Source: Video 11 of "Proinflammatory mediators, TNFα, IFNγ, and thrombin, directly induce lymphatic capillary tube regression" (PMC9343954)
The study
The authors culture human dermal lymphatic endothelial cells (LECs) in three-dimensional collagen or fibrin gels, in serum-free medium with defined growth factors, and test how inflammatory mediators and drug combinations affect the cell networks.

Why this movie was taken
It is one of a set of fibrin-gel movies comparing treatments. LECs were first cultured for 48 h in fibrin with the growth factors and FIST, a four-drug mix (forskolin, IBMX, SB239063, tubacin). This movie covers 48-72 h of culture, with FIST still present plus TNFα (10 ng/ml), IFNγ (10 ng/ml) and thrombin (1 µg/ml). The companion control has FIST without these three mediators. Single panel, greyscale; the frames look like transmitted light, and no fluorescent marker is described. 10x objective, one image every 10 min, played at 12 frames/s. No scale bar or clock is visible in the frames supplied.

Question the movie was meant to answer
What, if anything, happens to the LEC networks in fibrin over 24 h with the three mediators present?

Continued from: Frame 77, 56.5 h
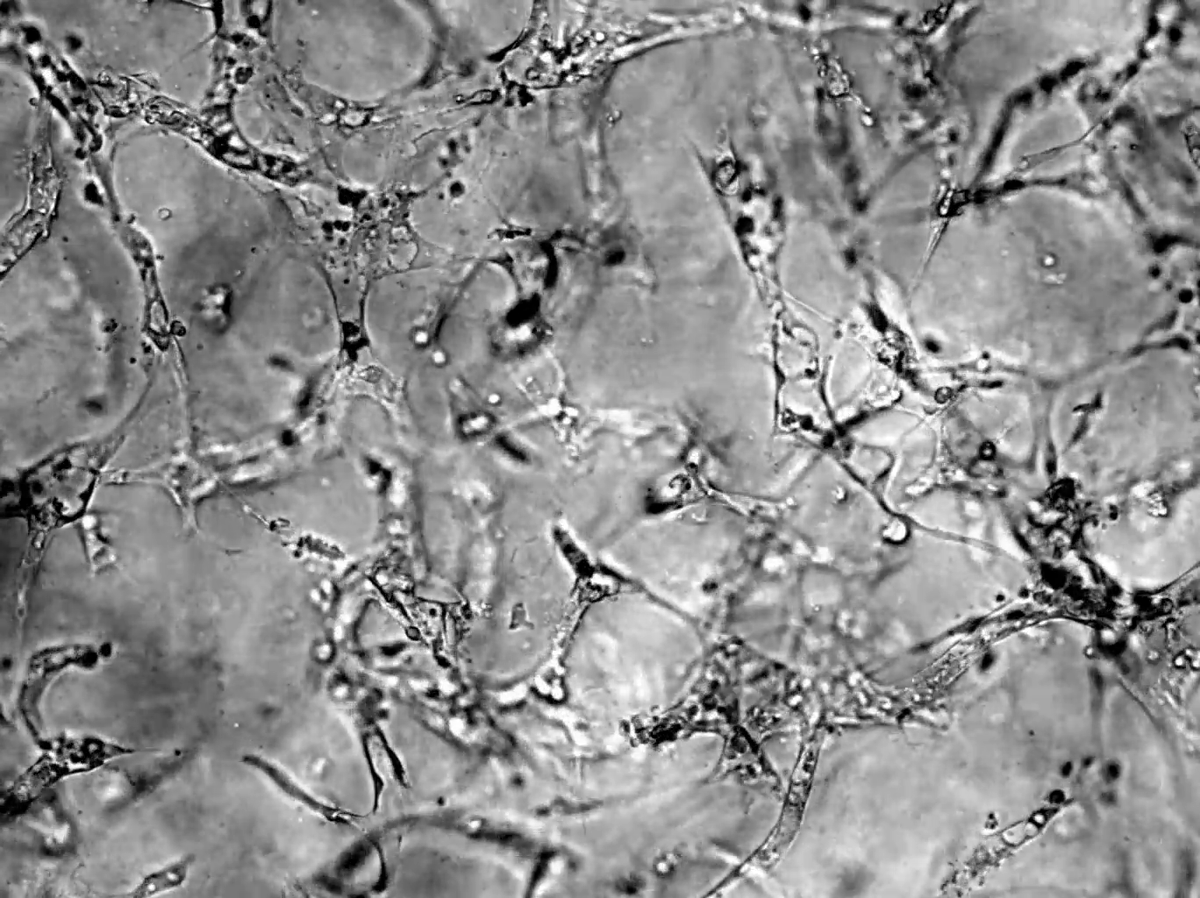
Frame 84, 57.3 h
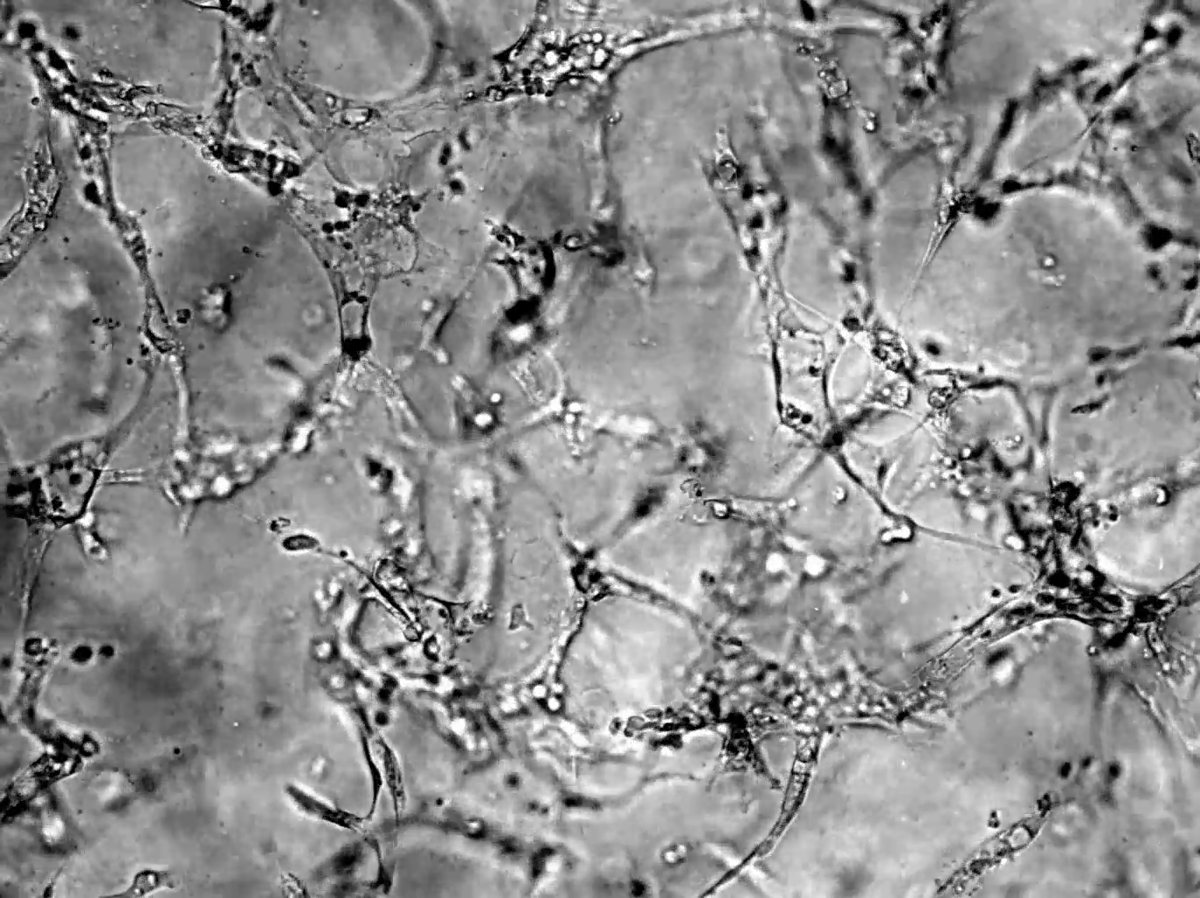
The LECs have moved from scattered single deaths to the breakup of whole cord segments. The cord running from the left junction toward the central-left cell mass stays smooth-walled until about 56.7 h, swells into a few bright lobes by 57.0 h, and is a row of round bodies by 57.3 h. Cells at the upper cord junction swell into a similar cluster, and the hooked lower-left process breaks up, leaving separate round bodies in the gel. Blebbing in neighbouring cells over tens of minutes fits apoptosis, plausibly driven by TNFα with IFNγ, although lost survival contacts could add to it.

Survivors also lose reach: the lower-left cell pulls in its pointed process, and a nearby spindle shortens from its free end. The midline star's thick upper arm thins to a thread. A broad process links the star with the dark cell on its other upper side from about 56.6 h, but is already fading by 57.3 h, so this contact is brief. The process reaching the large right junction holds.

The beaded spindle cell is now a compact, smooth oval near a thin strand. It sends out no new process and is probably a condensed corpse, although a second cell cannot be excluded.

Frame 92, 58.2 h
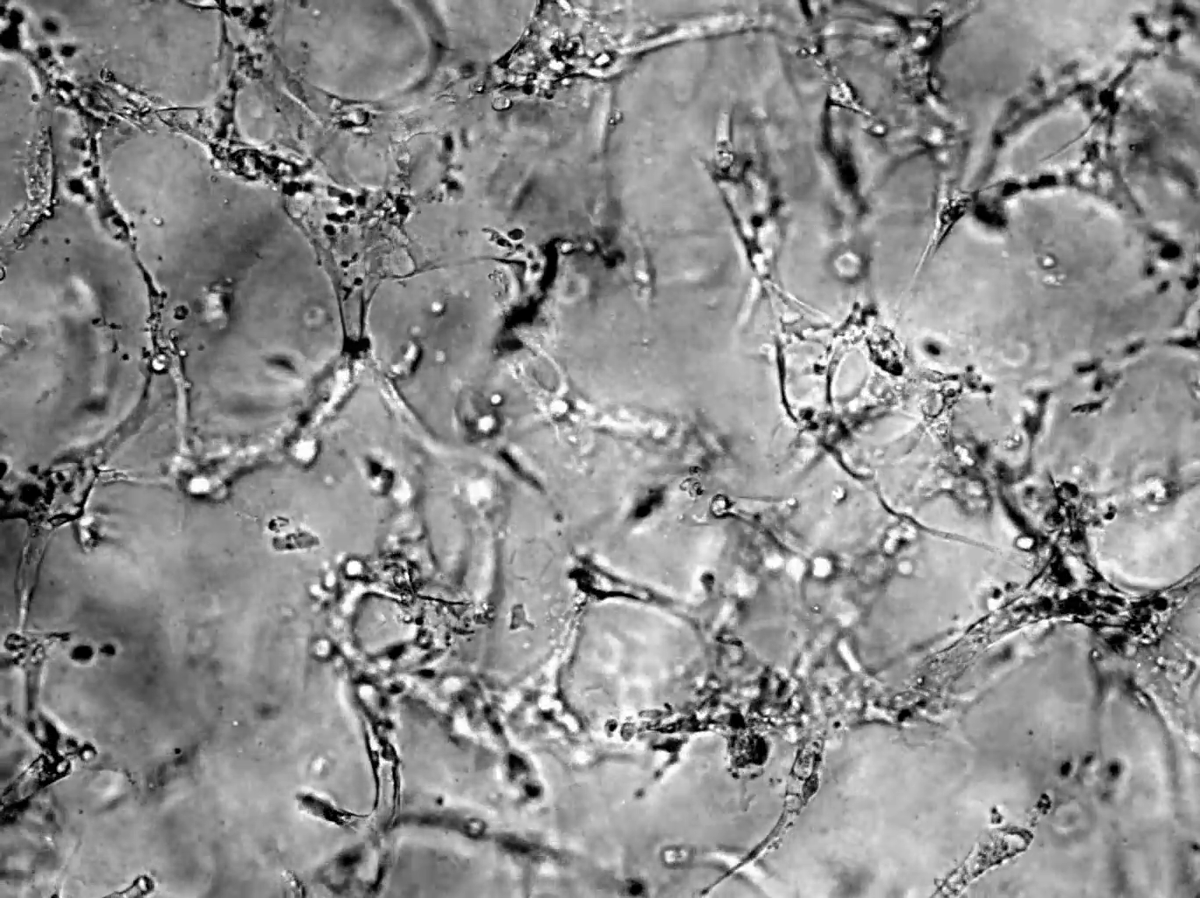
LEC death continues while survivors lose their reach, so the remaining bridges are giving way faster than new ones form. The compact oval on the left turns granular as its neighbouring straight strand disappears by 57.6 h, which supports a corpse. At the lower central junction, a spiky cell draws in its projections over roughly 10 minutes and becomes a dense, granular ball. Cortical contraction has stripped its adhesions; whether the cell is dying or only contracting cannot be told from its shape.

The long process beneath that junction pulls back, leaving a short spur by 57.9 h. The midline star loses both of its upper links: the process shared with the dark cell above fades, and the old upper arm breaks, leaving a separate bead. The star condenses into a blunt body, though its right arm holds.

Survivors can still protrude: an elongated cell emerges below the central-left mass by 57.9 h, then shortens slightly, and a fine strand spans toward the dark upper-central cell by 58.1 h. That strand could instead be a tether left as the webbed sheet withdraws. TNFα with IFNγ remains a plausible killer; thrombin's share is unresolved.

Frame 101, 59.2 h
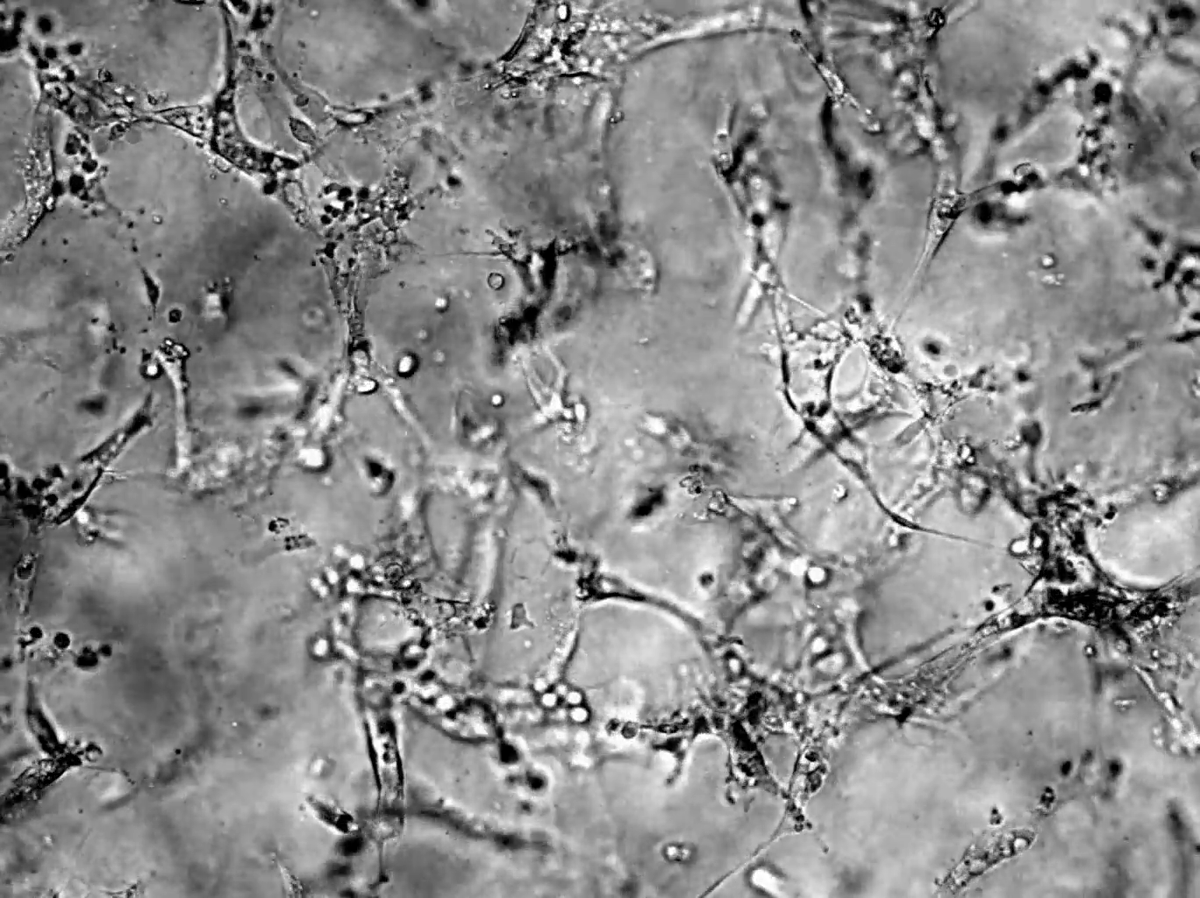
Living LECs are still reaching across gaps while dying or overstretched neighbours open new ones, and connections are again lost faster than replaced. The cord beneath the dark upper-central cell parts abruptly between 58.3 and 58.5 h; its near end recoils into a knot of round bodies, as expected when a weakened link fails under tension. The descending left cord also breaks, by about 58.8 h, leaving a small isolated spindle, and the cord below it turns granular. By 59.0 h the taut apex of the central-left cord has become lumpy, probably early death.

The midline cell counters this. The gap to the spindle above it narrows from about 58.6 h and is nearly bridged by 59.2 h, while its right arm becomes a longer, clearer arc.

The granular ball at the lower central junction puts out spikes from 58.3 h, elongates, and by 59.2 h touches the vacuole-filled process beside it, so the two form a V. Its rounding was therefore reversible contraction, perhaps Rho-driven, and not death. Thrombin's contribution remains a guess.

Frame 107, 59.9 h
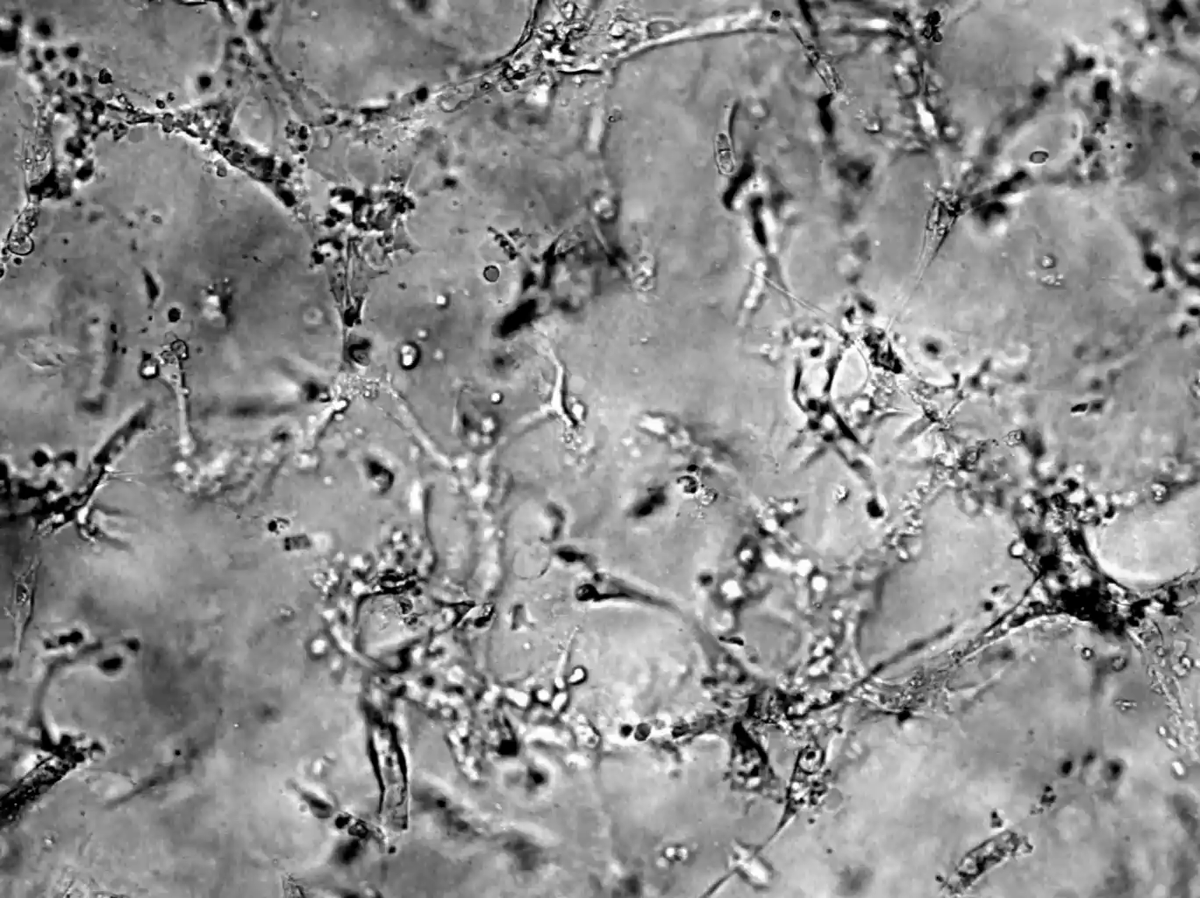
Tension is winning over anchorage again: freshly made links are giving way and another cord is fragmenting. The midline cell's arched tether to the bead cluster below parts by 59.3 h and shrinks to a short spike. By 59.6 h the cell's left end has become a blunt knob. The neighbouring spindle separates from the cord above it at about the same time and the gap reopens, so the bridge I saw forming never became stable. The process reaching the large right junction thins and lets go by about 59.3 h, has drawn back by 59.5 h and ends as a dark, blunt tip; the cord behind it also becomes discontinuous. Release, then recoil within 10-20 minutes, suggests a stretched process whose grip failed.

The upper-left cord, already lumpy inside an intact outline, loses its edges and appears as a chain of round bodies by 59.9 h. This fits apoptosis, although a late focus shift exaggerates the contrast.

Survivors still adjust. A small branched cell right of the central-left mass keeps a side strand toward it, though this narrows, and the lower-left cell bends a process toward nearby round bodies. TNFα with IFNγ probably drives the killing; raised contractility, perhaps from thrombin, could explain the retractions.

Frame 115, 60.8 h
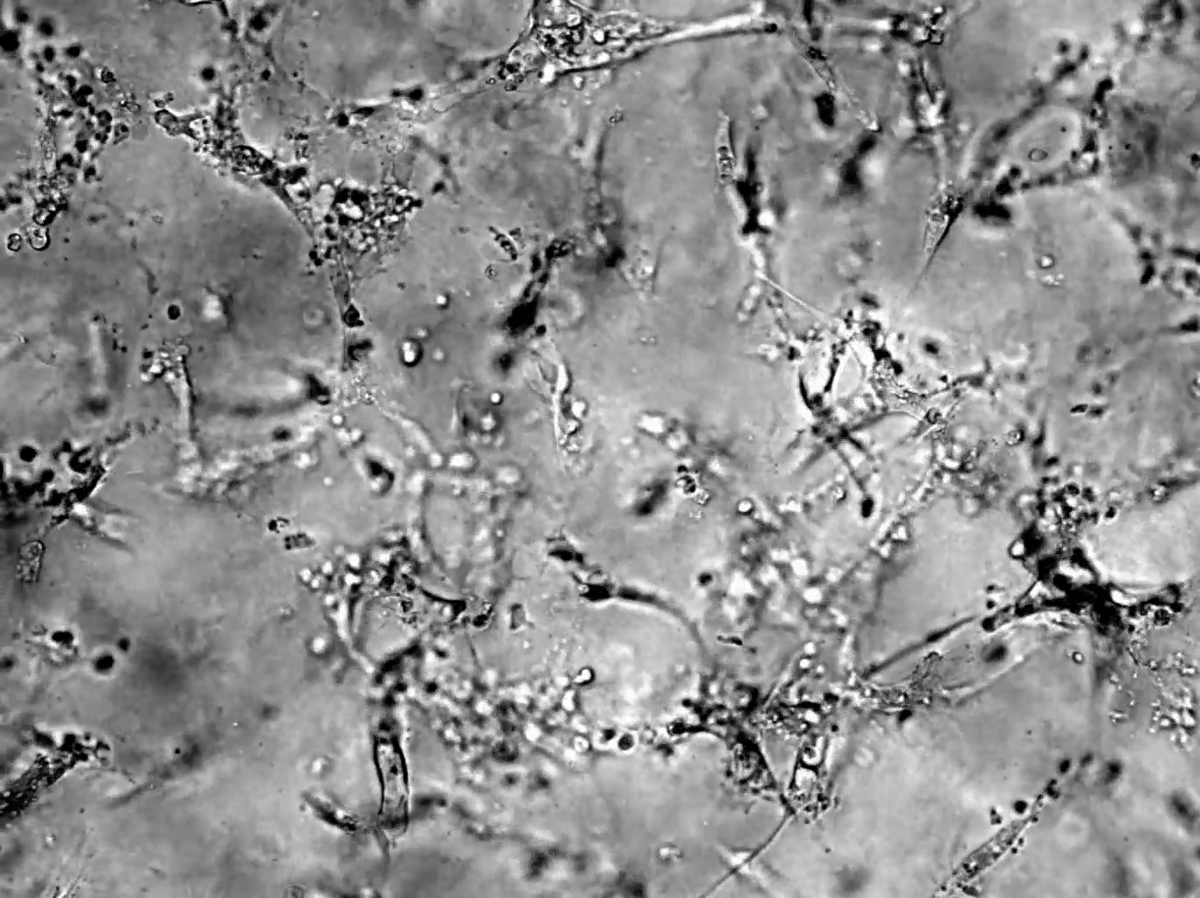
The LEC network keeps disconnecting as cells die, yet a few survivors still reach into the fibrin. The small branched cell right of the central-left mass loses its side strand by 60.2 h and becomes a narrow, beaded body. The upper-left cord, already beaded, now separates into two clusters, as expected when dying cells stop carrying tension. The spindle at the left edge shortens into a granular oval, and the process above it turns beaded late, around 60.8 h. Both fit apoptosis.

The spindle beside the midline cell raises a short triangular process away from it at about 60.1-60.4 h, then draws it in; a thin link between the two cells re-forms and fails over the same half hour. By 60.8 h the midline cell's lower arm is thin and bowed, suggesting weakened anchorage.

The slender lower-right cell lengthens again toward nearby round bodies, so its earlier shortening and lumpiness had not committed it to death. The upper-right spindle, by contrast, shows only a thinning thread where its process reached the ring-shaped mesh. Protrusion survives in some cells, perhaps through unequal sensitivity to the mediators, but I see no durable repair of the network.

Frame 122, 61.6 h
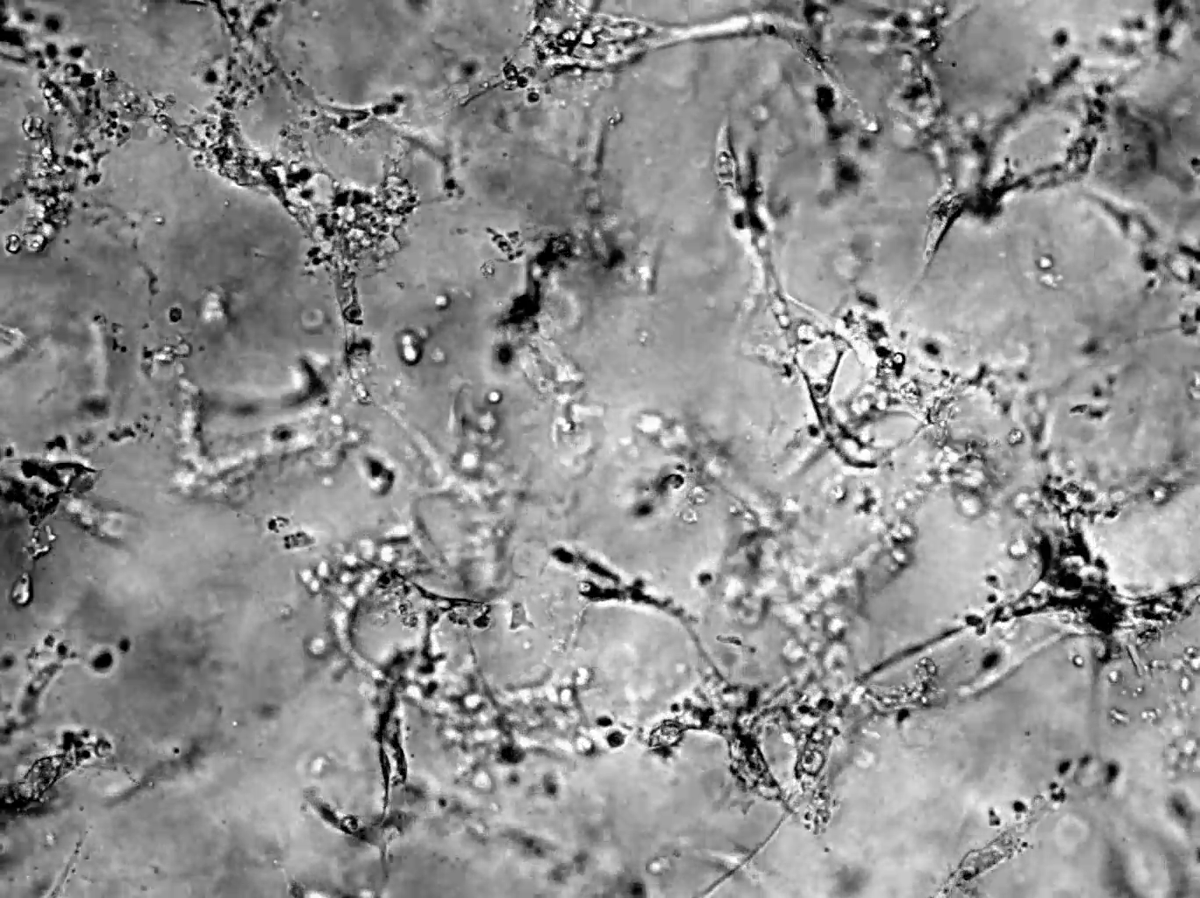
The surviving LECs keep pulling in the fibrin, and the last long spans are detaching or narrowing. The cord from the upper cell sheet to its left-hand neighbour stays continuous until about 61.3 h, then parts, leaving a separate dark cell. A straight, bulb-ended process below the ring-shaped mesh holds until 61.5 h; by 61.6 h it is a shorter hook, as if its tip had lost its grip. The two-walled cord below the central-left mass narrows into a dark, twisted strand. That could be collapse of a tube or contraction of its cells; a late focus shift also affects these shapes.

Active cells remain. The spindle beside the midline cell stretches down against it from about 61.0 h, so the pair takes on a forked outline, and the midline cell's right arm still reaches the lower cluster. A faint strand also rises from the bead cluster below toward the midline cell. Fine spikes appear beneath the large right junction from about 61.2 h; they could be new protrusions or retraction fibres. Contractility, perhaps thrombin-driven, and death-related loss of adhesion remain inseparable here.

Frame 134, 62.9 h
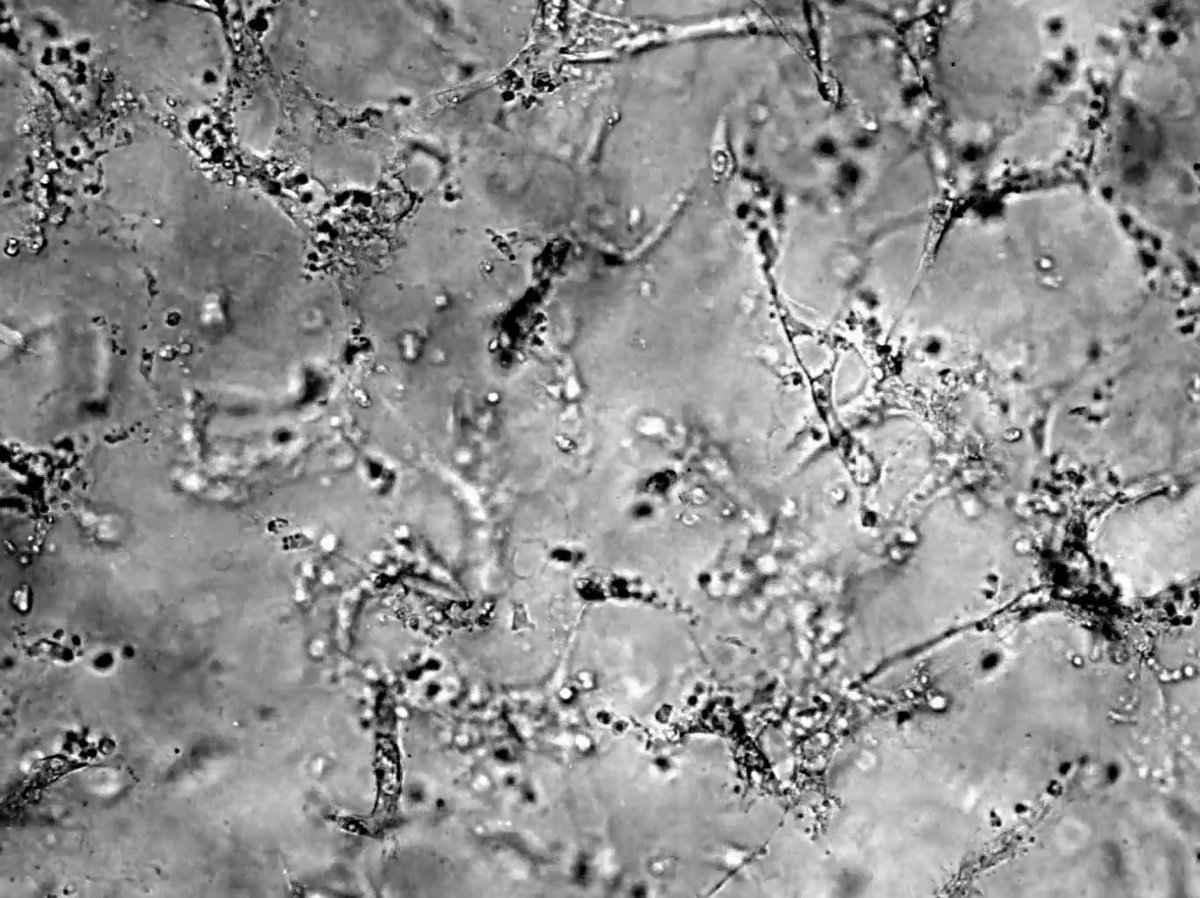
The midline cell loses its right-hand bridge by fragmentation while a new link reaches it from below, so death and repair meet in one cell group. The spindle lying against it breaks away, leaving a separate dark body by 62.0 h. The right arm to the lower cluster becomes beaded from about 62.2 h and by 62.9 h is a row of round bodies with the bridge lost, which fits an apoptotic arm or neighbour, plausibly killed by TNFα with IFNγ. The cell body stays compact, and from about 62.0 h a strand from the bead cluster below reaches it clearly. The cord above the ring-shaped mesh and one at the far right also turn beaded, and the neck below the upper-left junction, already interrupted, tapers to a thread.

Other LECs still grip fibrin and protrude. From about 62.2 h, a process beside the dark upper-central cell grows toward the spindle above the mesh and stops just short of it by 62.9 h. The upper-right spindle's fine strand to the mesh becomes clear again.

The cord that narrowed and twisted is broad again from 62.0 h, so permanent tube collapse is unlikely; reversible contraction or focus fits better.

